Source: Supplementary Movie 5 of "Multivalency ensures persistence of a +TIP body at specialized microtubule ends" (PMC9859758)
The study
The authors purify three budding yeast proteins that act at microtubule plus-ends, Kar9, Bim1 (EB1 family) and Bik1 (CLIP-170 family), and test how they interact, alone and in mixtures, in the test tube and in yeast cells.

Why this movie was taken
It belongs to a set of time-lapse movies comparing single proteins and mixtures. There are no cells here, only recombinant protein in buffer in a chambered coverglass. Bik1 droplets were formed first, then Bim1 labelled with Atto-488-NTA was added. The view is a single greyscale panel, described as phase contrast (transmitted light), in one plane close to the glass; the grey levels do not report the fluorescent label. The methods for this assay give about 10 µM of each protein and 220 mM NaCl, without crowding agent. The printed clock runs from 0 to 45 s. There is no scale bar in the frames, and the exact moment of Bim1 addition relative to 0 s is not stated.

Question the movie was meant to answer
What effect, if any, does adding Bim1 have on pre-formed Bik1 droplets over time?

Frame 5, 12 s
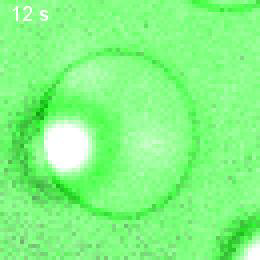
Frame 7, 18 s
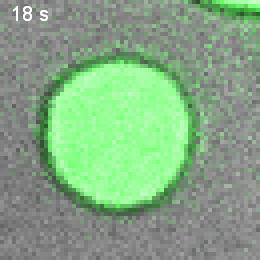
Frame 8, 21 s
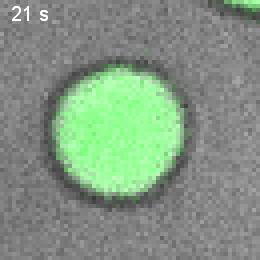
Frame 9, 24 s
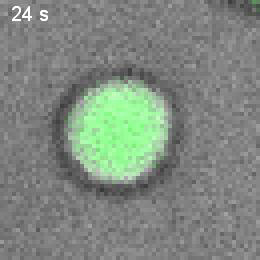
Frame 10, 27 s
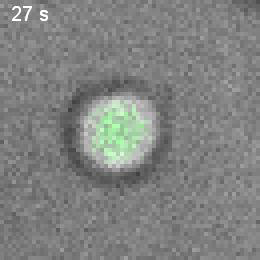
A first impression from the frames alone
Most shrinkage happens after labelled Bim1 has left the surrounding buffer. Seen: the buffer signal is strong at 12 s, patchy at 15 s and nearly gone by 18-21 s. Most of the shrinkage comes after that, and no label returns to the buffer between 33 and 45 s. If the well ended at a uniform, roughly 10 µM Bim1, a lasting buffer signal might be expected, unless it lies below the display floor. Inference: a concentrated Bim1 plume may have passed over the droplet and left it loaded, so that retained Bim1 drives dissolution. Alternatively the same flow replaced the local buffer with Bik1-poor solution, and dilution drives dissolution. These give opposite answers to the movie's question.

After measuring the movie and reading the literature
Droplet shrinks after green haze fades below display
In the one droplet filmed, the green haze from added Bim1 fades below what the movie can display before most of the droplet dissolves, but this does not show that Bim1 left the liquid, because the droplet itself also looks green-free while it is still there.

The causal question cannot be settled here: there is no mock addition, raw fluorescence or calibration, and only one droplet in one movie.

Bik1, the yeast CLIP-170 protein, condenses alone at reduced salt; the paper says that adding Bim1, its EB1 partner, resolubilises it, and offers this movie. The first reader noticed that green haze fades from the buffer before most shrinkage, and asked whether retained Bim1 or dilution does the work.

Seen: the sequence is right. Buffer green falls from at least 120 at 12 s to 49 at 15 s, 0.5 at 18 s and zero from 21 s. The droplet then still holds 78-93% of peak volume at 18 s and 54-67% at 21 s, and is gone at 33 s. The fall to 15 s exceeds twofold even with clipping, under steady transmitted light, though green rescaling between frames cannot be excluded. Out-of-focus bodies change position between 12 and 18 s, so liquid was probably moving.

What does not follow is that Bim1 left. At 27 s, 109 of 316 interior pixels lack green, nearly all toward the rim; at 30 s it is 88 of 88 measurable ones, centre included. Either a floor hides label, so a dark buffer does not mean an empty one, or the droplet has lost its label, which speaks against retained Bim1 finishing the job. A one-floor thickness model fits but is loose; it also implies that the haze fell at least 2.4-fold, so not all clearing is display. Overhead droplets add haze, and the dye binds any His-tag, perhaps Bik1's.

Dilution or salt remains possible for this movie. The shrinkage rate lies inside my dilution-only estimate, protein mixtures were made at about 500 mM NaCl, where Bik1 is soluble, and the salt of the added Bim1 is not given. Bik1 alone stays stable in 1 of 1 tracked droplets, but nothing was added there.

The paper's general conclusion has independent support: premixed Bim1 and Bik1 at 200 mM NaCl stay in the supernatant, although Bik1 alone condenses at 5 uM and 250 mM. The gels lack a Bik1-alone lane. Bik1 self-assembly needs its CAP-Gly domain and EEY/F-like motif, and Bim1's tail binds that CAP-Gly, so Bim1 as a competing, dissolving ligand is plausible and of a known kind, but inferred.

Verdict: sequence confirmed in one droplet; 'left the buffer' is a display threshold on top of real mixing; cause undecidable. Raw FITC data and a salt-matched mock addition would settle it.

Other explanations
1. Local dilution or a salt pulse is the main driver in this movie (about 22%). For: likely flow; mixtures were prepared at high salt, usually 500 mM, where Bik1 is single-phase. My dilution-only limit, 2D/K = 0.7-5 um2/s with assumed D 20-40 um2/s and K 16-60, brackets the measured 1.2 um2/s. Against: the premixed solubility result at a defined final salt. The salt of the added Bim1 is not stated.
2. Plume loads the droplet, Bim1 really leaves, retained Bim1 dissolves it (about 8%). For: interior still capped at 18-21 s while the buffer is dark. Against: at 30 s the droplet is as green-free as the buffer; absence in the buffer is not shown.
3. Haze from labelled out-of-focus droplets overhead, swept away or dissolved (contributor). For: haze is brighter near the droplet (57 vs 44 at 15 s) and toward the upper-right droplet (23 vs 1-6 in the other quadrants at 18 s). Against: near-uniform cap at 12 s.
4. Green is not specific to Bim1: Atto-488-NTA binds His-tags; tag cleavage is listed only for Kar9 constructs, and Bik1 kept its tag in later work. Whether Bik1 was tagged here is inferred. Untested.
5. Per-frame green rescaling: not excluded; the interior cap hides it to 21 s.
6. Room light: saturates 9 s, but grey is steady from 12 s. Bleaching: the buffer falls while the interior stays capped, so unlikely.

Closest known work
PMC9859758 (source, opened): nearest; same dissolution of Bik1 droplets by Bim1. Left over: only the order of haze fading and shrinkage in one droplet, with no established cause.
PMC11782662 (opened): Bik1 condensation against salt and protein, CAP-Gly and EEY/F-like motif required, over 60-fold enrichment; no addition of Bim1 to Bik1 droplets in the passages read.
PMC8211317 (opened, review): ligands preferring the dilute-phase scaffold suppress condensation and can dissolve condensates (e.g. profilin on Httex1); general theory, other proteins.
PMC9859754 (opened in part): Mal3/Tea2/Tip1 co-condense under crowding; opposite direction.
PMC12661437, PMC8664194: search abstracts only.

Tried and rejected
Droplet-to-buffer ratio at 12 s: both capped. Buffer level after 18 s: essentially all pixels at the floor, no estimate. Concentration/floor fit: under-constrained, blur implausibly wide, weak support only. Shrinkage law: R squared is linear for inner edge and ring (R2 0.997, 0.995), but a four-point bright-area radius fits linear R slightly better (0.998 vs 0.994), so no rate law is claimed. Separating dilution from Bim1 by rate: cannot. Label returning at 33-45 s: none above the floor. Bik1-alone lane in the raw gels: absent.
Corrected on re-check: at 30 s the fraction is 88 of 88 measurable pixels, not 88 of 112 measurable.

